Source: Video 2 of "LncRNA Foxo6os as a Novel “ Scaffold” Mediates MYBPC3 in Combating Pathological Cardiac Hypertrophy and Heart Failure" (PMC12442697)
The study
The authors study Foxo6os in mouse heart failure caused by pressure overload, and in cultured cardiomyocytes treated with angiotensin II (Ang II, 10 nM for 48 h), their cell model of pathological hypertrophy. They change Foxo6os levels and examine cell size, sarcomeres, calcium and contraction.

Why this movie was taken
Videos 1 and 2 go together as a comparison concerning Ang II treatment; Videos 3 and 4 concern Foxo6os overexpression. Video 2 is probably the Ang II-treated culture and Video 1 its control, but the captions do not say so. The cells are primary cardiomyocytes from 1-day-old C57BL/6J mice, loaded with the calcium-sensitive dye Rhod-2 AM (orange, brighter when calcium rises; the methods describe it as reporting mitochondrial calcium). There is one panel, filmed on a Cytation C10 confocal microscope. The methods describe recordings of about 10 s during spontaneous beating; this file has 50 frames and no printed clock, and the frame interval is not stated. Scale bar 200 µm.

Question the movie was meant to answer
How does the calcium signal in these cardiomyocytes behave over time, and does Ang II treatment alter it?

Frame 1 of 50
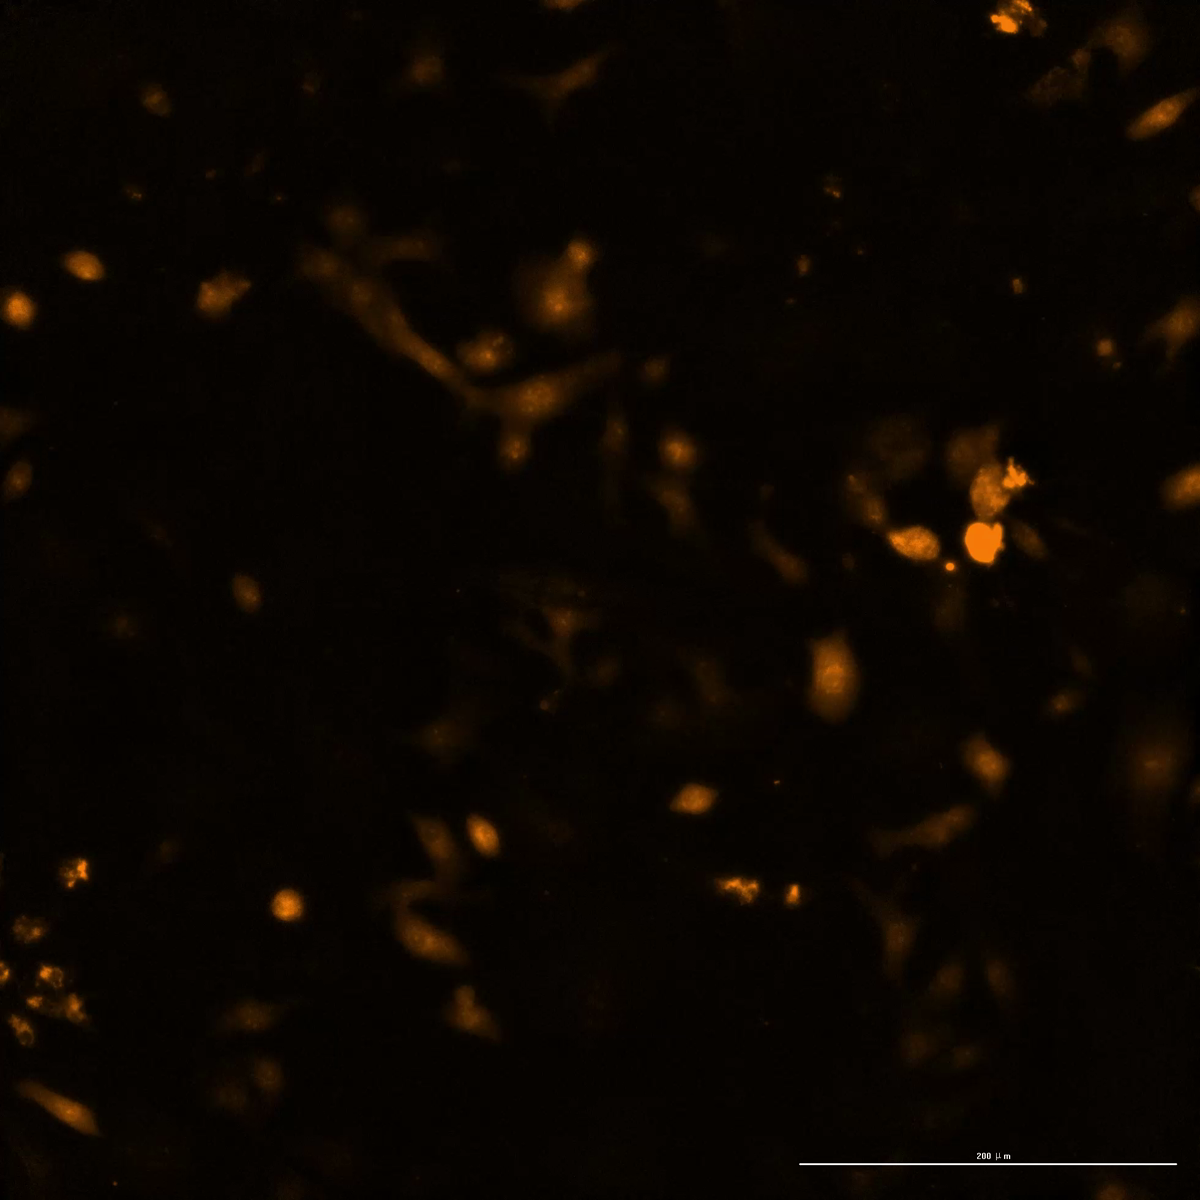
These neonatal mouse cardiomyocytes can beat without a pacemaker electrode. In such cells, each action potential opens L-type calcium channels, and the entering calcium triggers further release from the sarcoplasmic reticulum through ryanodine receptors. Calcium then binds troponin C and the sarcomeres shorten, until SERCA and the sodium-calcium exchanger clear it. Mitochondria take up part of each load through the uniporter, matching ATP supply to work. Ang II, acting through AT1 receptors and Gq, drives hypertrophic signalling that can disturb this cycle, so the movie tests whether Rhod-2 still rises and falls with each beat, how strongly and how regularly.

Here the culture is sparse: many cells sit alone, while a branching chain of elongated cells touches end to end and could pass excitation through gap junctions. Most cells hold a low to moderate, diffuse Rhod-2 signal, so the dye probably reports cytosolic as well as mitochondrial calcium. A few compact, rounded cells are much brighter, and ragged, intensely stained clumps are probably dying cells or debris. Because Rhod-2 brightness also depends on dye loading and cell thickness, one frame cannot separate resting from activated cells; some spindle-shaped cells may be fibroblasts. Neither beating nor an Ang II effect can be judged yet.

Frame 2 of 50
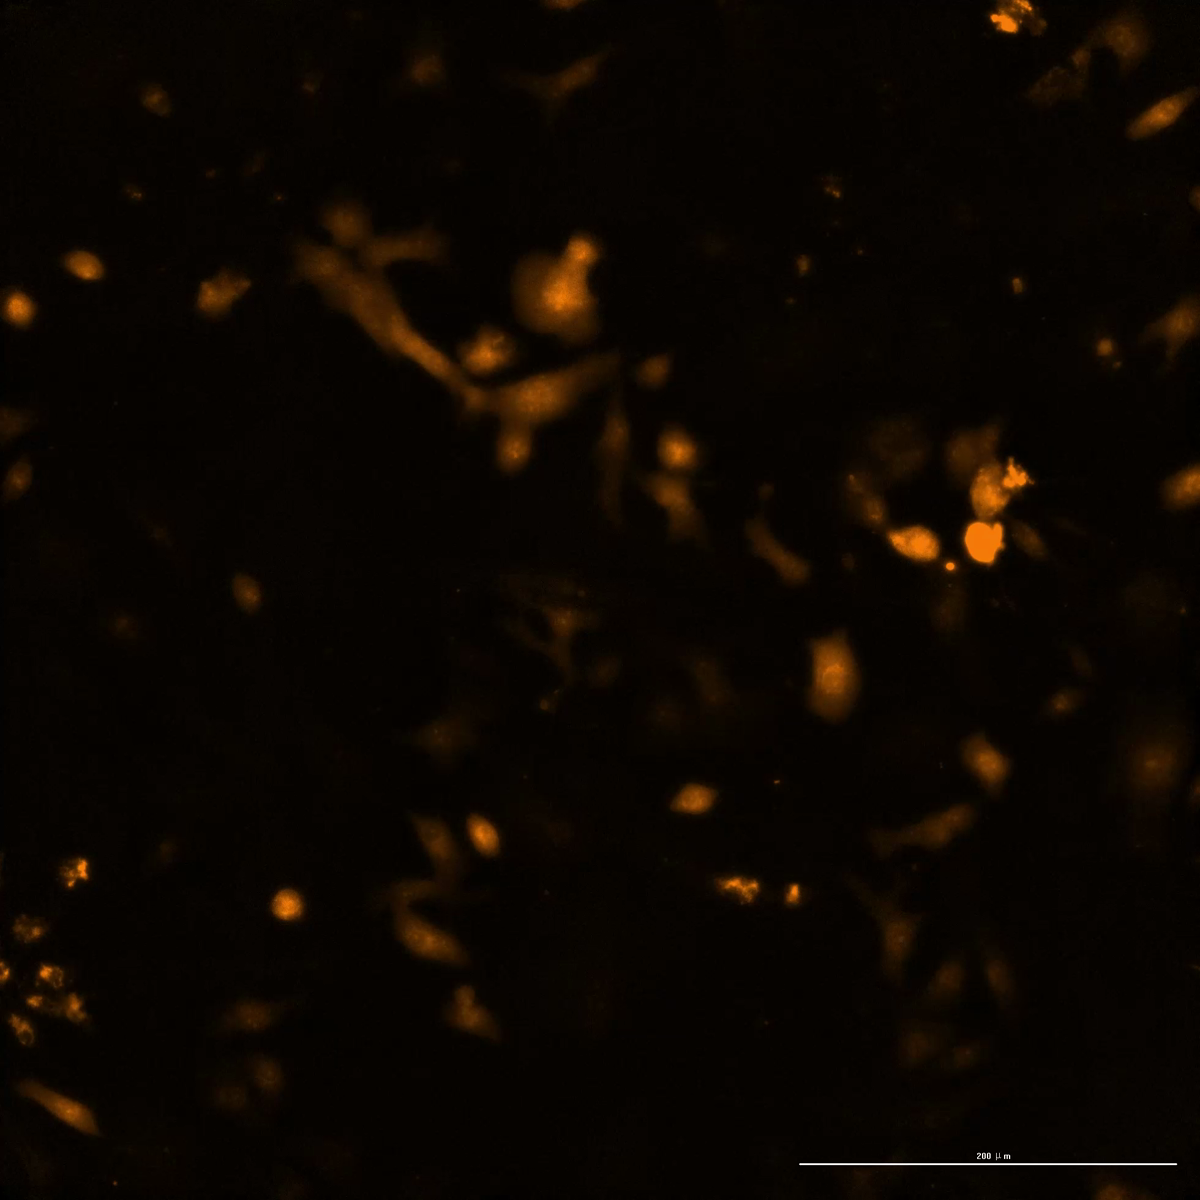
One group of cardiomyocytes has fired: calcium rises together through the branching chain, the large spread cell beside it and several small neighbours, out to an elongated cell roughly 300 µm from the chain's far end. Rhod-2 climbs by about 50-90% in these cells. A bright oval cell and its neighbour, beside the most intensely stained body, also gain 10-15%. Isolated cells and the debris hold nearly steady, so this is a real calcium transient in one network, not a lamp or focus change.

No wavefront is caught. If the file spans about 10 s, frames are roughly 0.2 s apart, whereas an action potential passing through gap junctions would cross this group in milliseconds. Some responders look separate, so they probably touch through thin processes too dim to see. Rhod-2 brightens diffusely through whole cell bodies, which suggests a largely cytosolic rise from L-type entry and ryanodine-receptor release; in adult rat myocytes, Rhod-2 loaded without chemical reduction also reports large, fast cytosolic transients (PMC8818789). The slender cell beside the chain also brightens, making it more likely a myocyte than a fibroblast. Shortening is not clear, and one rise says nothing yet about rhythm or Ang II.

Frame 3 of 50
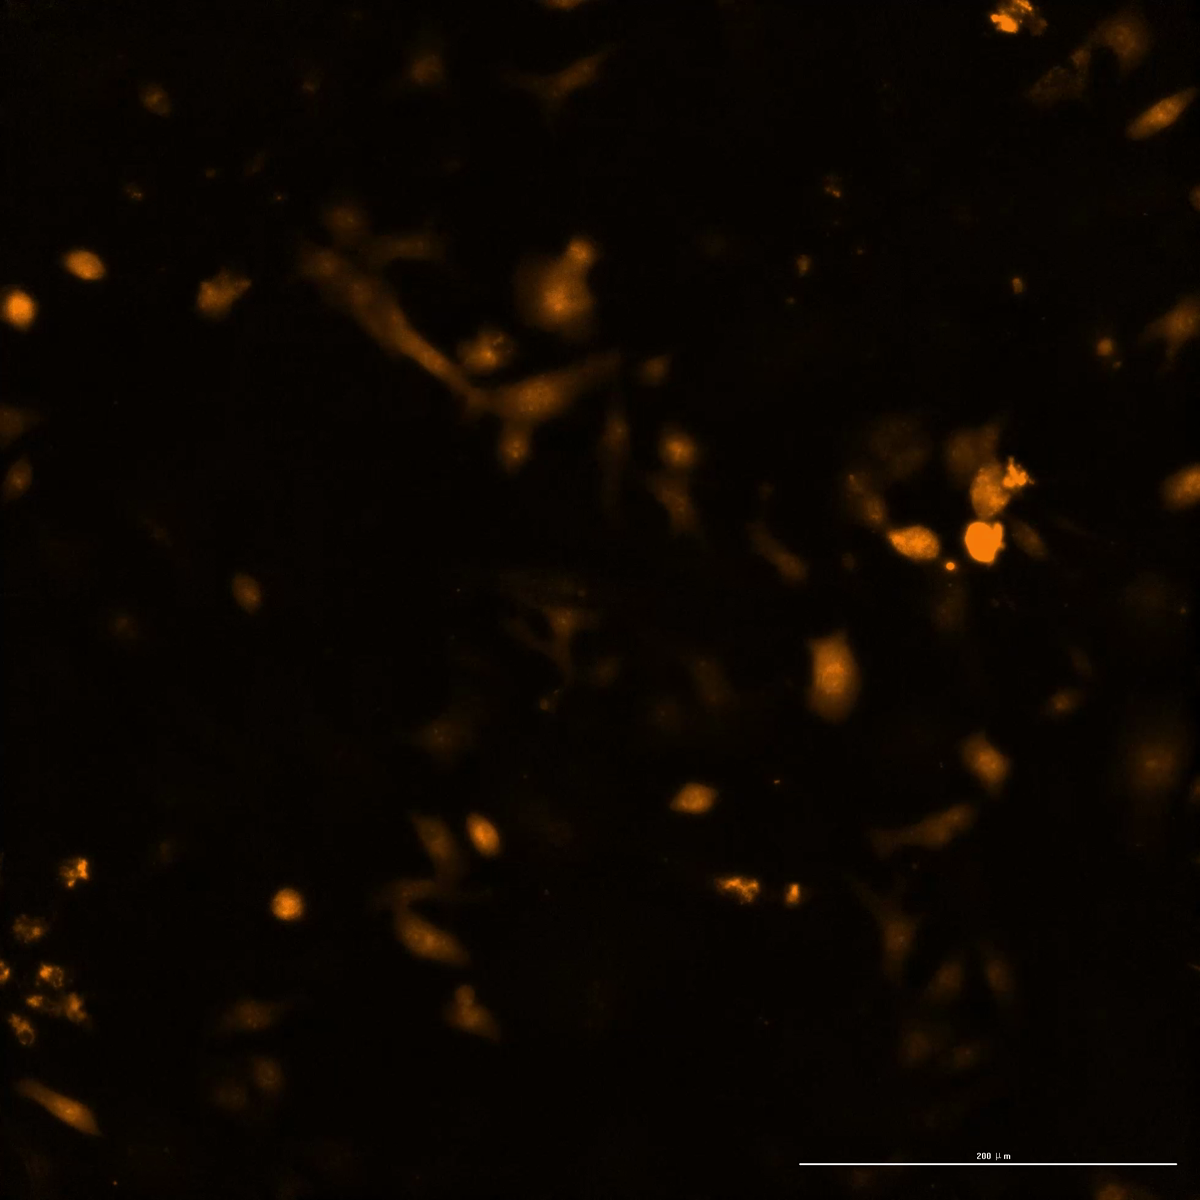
The connected cardiomyocytes are now clearing calcium together. Rhod-2 has lost about three quarters of its rise across the branching chain, the large spread cell, the small neighbours and the outlying elongated cell. The shared fall supports one electrically coupled group repolarising after a single beat: L-type channels close, ryanodine-receptor release stops, and SERCA and the sodium-calcium exchanger probably remove the calcium. Neonatal mouse ventricle relies more on calcium crossing the cell membrane, and less on its sparse sarcoplasmic reticulum, than adult muscle (PMC11432613).

Other cells are only now at their peak. Two compact cells about 115 and 155 µm beyond the chain's far end brighten by roughly 30% and 50%, and the large isolated cell is slightly up. They fire one frame after the network, so they either follow it through a slow link or beat on their own.

Much of the network's rise is lost within perhaps 0.2 s. Mitochondria usually release calcium more slowly, so this favours a largely cytosolic transient. The remaining signal may be incomplete decay or dye held in organelles, and relaxation of the sarcomeres cannot be resolved.

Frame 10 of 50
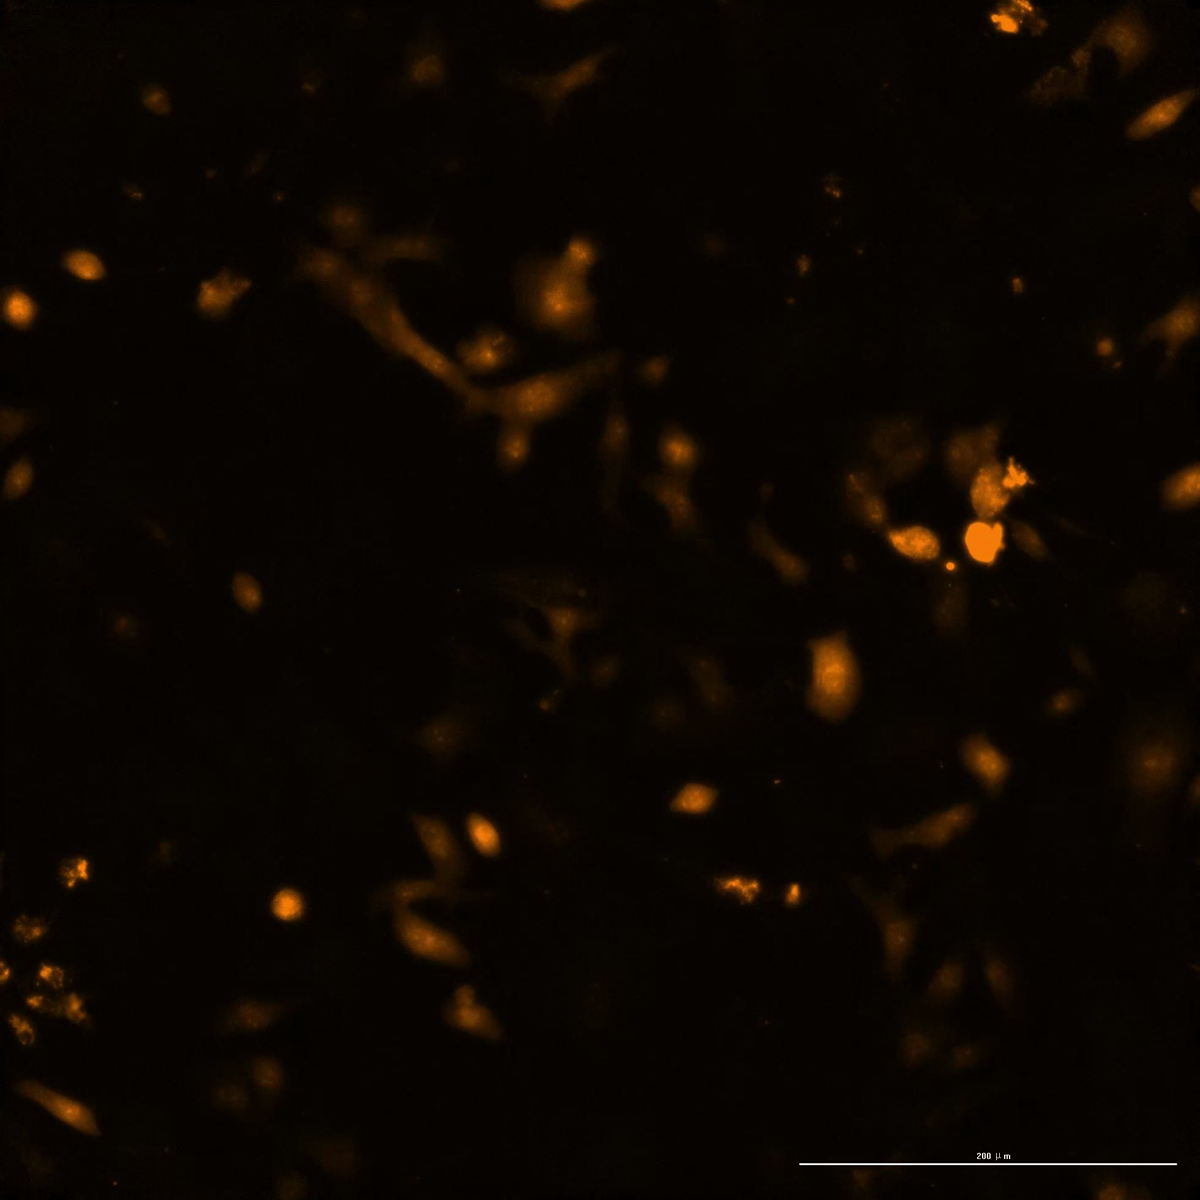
The coupled cardiomyocytes beat twice more. The branching chain, the large spread cell and the small neighbours brighten together at frame 6 and again at frame 9, returning close to rest in between. With the beat at frame 2, the intervals are four and three frames, so the rhythm is about 3.5 frames, roughly 0.7 s or 86 beats per minute if the file spans 10 s. The same cells taking part each time strengthens the case for one electrically connected network.

The rise at frame 6 is about 47% of the first, and that at frame 9 about 63%. A beat falling between frames would be caught partly decayed, which can explain the smaller one at frame 6; the drop from frame 2 to 9 suggests transients are also shrinking. Resting Rhod-2 in the network is still flat, with no calcium build-up.

Other cells fire too. The large isolated cell gains about 40% at frame 6, with a smaller rise at frame 10, and the two compact cells beyond the chain peak at the same frames, again slightly late. Several cells at the field's edges flash at frames 5 to 8 on timing of their own.

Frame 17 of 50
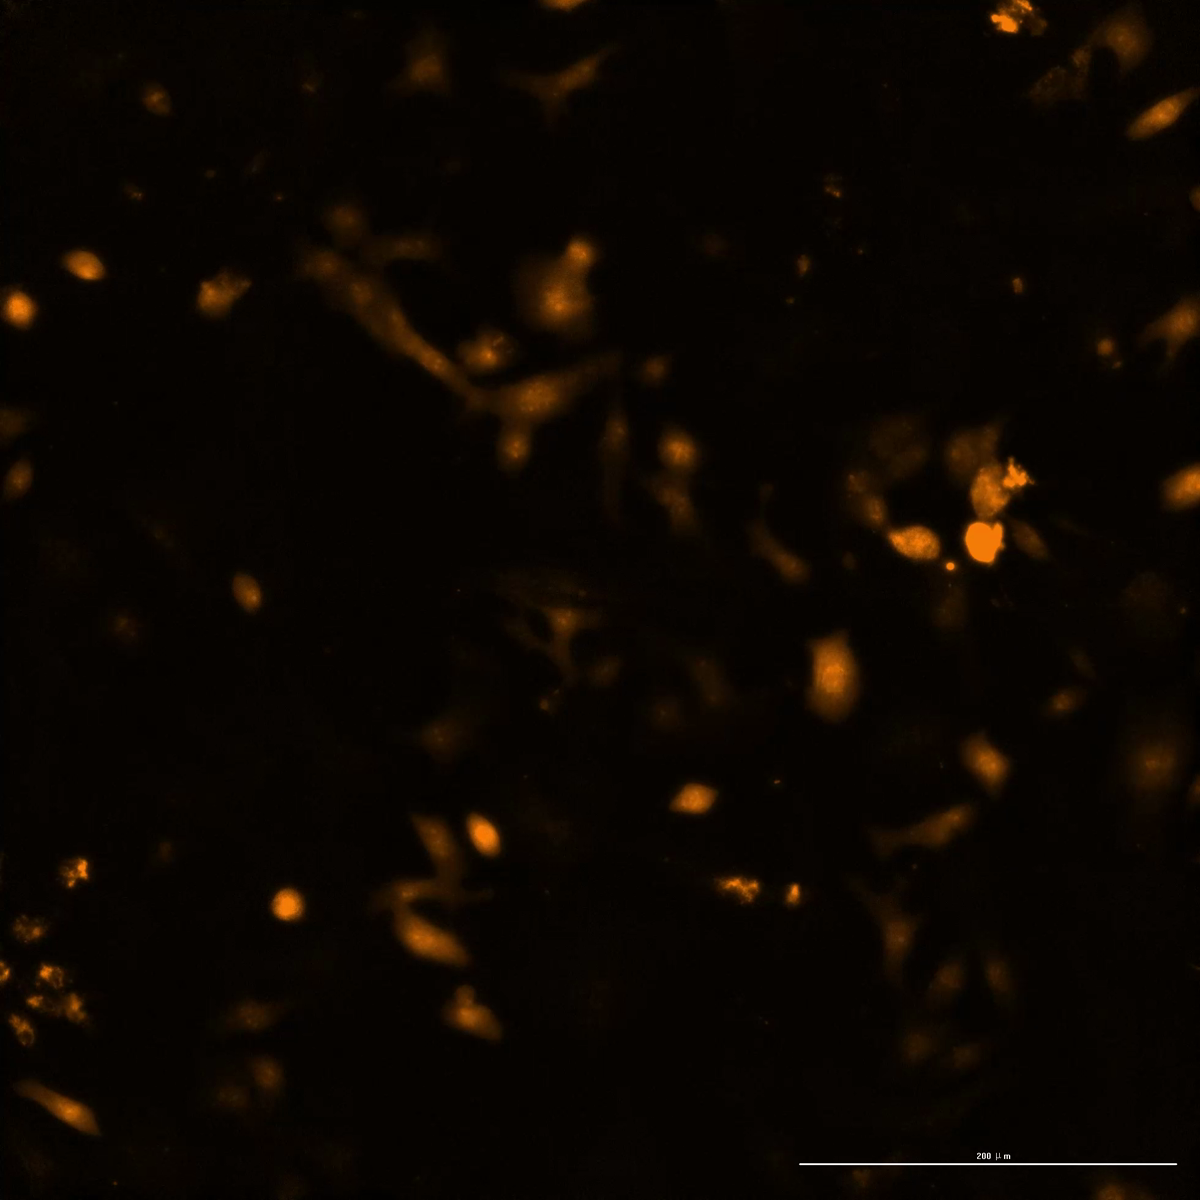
The coupled network keeps its rhythm, but each beat moves less calcium. The chain, the large spread cell and their neighbours brighten together at frames 13 and 16, as a 3.5-frame rhythm would place them, yet the rises reach only about 18% and 24% of the first transient. A pacing site is therefore still firing and its excitation still spreads; what fails is the size of the calcium signal, probably because L-type entry or store release is weakening. Resting Rhod-2 between beats has begun to creep up.

A second group is now active. The spindle-shaped cells about 250 µm from the chain, which had been brightening slowly, jump by nearly half at frame 12 and rise again at frame 15, one frame before the network each time. Their signal stays high between events instead of returning to its starting level, so calcium is cleared less completely there. Two spread cells on the chain's opposite side also flash at frame 12. The large isolated cell and the compact cells beyond the chain give small rises at frame 13. Several independent or loosely linked pacing sites probably share this field, and an Ang II effect still cannot be judged.

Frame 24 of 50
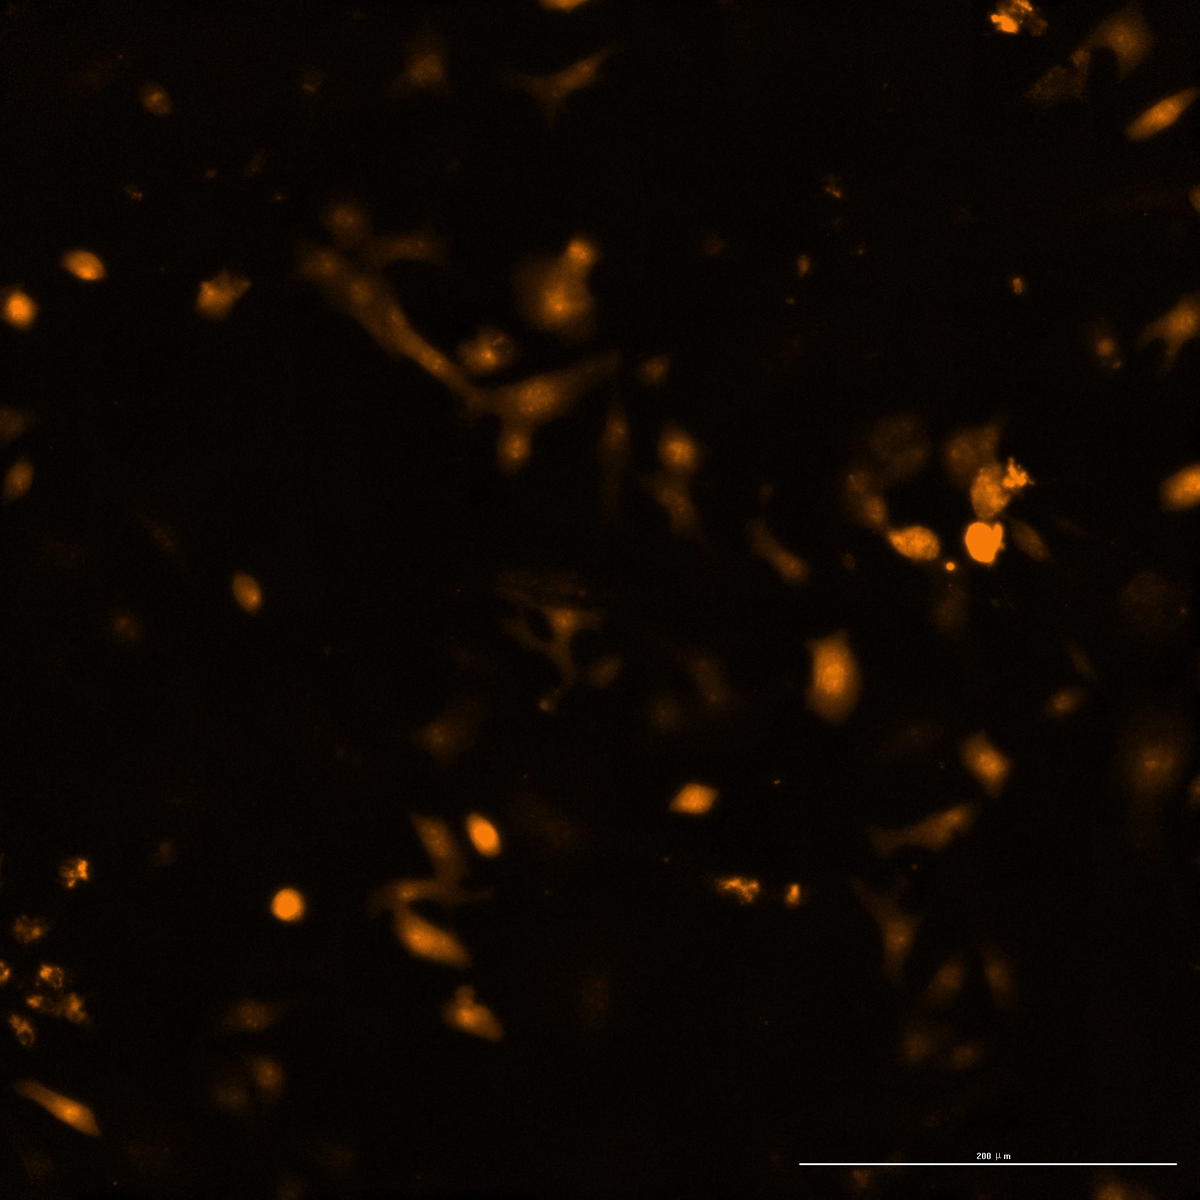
The coupled cardiomyocytes are still beating on time, but very weakly. The chain and its neighbours brighten together at frames 19 to 20 and at frame 23, close to the 3.5-frame rhythm, with rises only about 10-12% of the first transient. Meanwhile their resting Rhod-2 has climbed by roughly a quarter of that first transient. A smaller swing on a higher floor suggests calcium is released less and cleared less fully, not that the pacemaker has paused. Illumination of the dye, with resulting oxidant stress, is one possible cause; the dye's own behaviour is another.

Outside the network, the spindle-shaped group fires again at frame 20, by about 28%. At frame 19 an isolated round cell jumps by about a quarter in one frame, stays high for two frames and falls only part of the way by frame 24; its centre reaches the display limit, so the true rise is larger. That slow, incomplete recovery looks more like a calcium surge in a stressed cell than a normal beat. The bright oval cell that fired at frame 2 also gives a transient at frame 19. Any effect of Ang II still needs the companion recording.

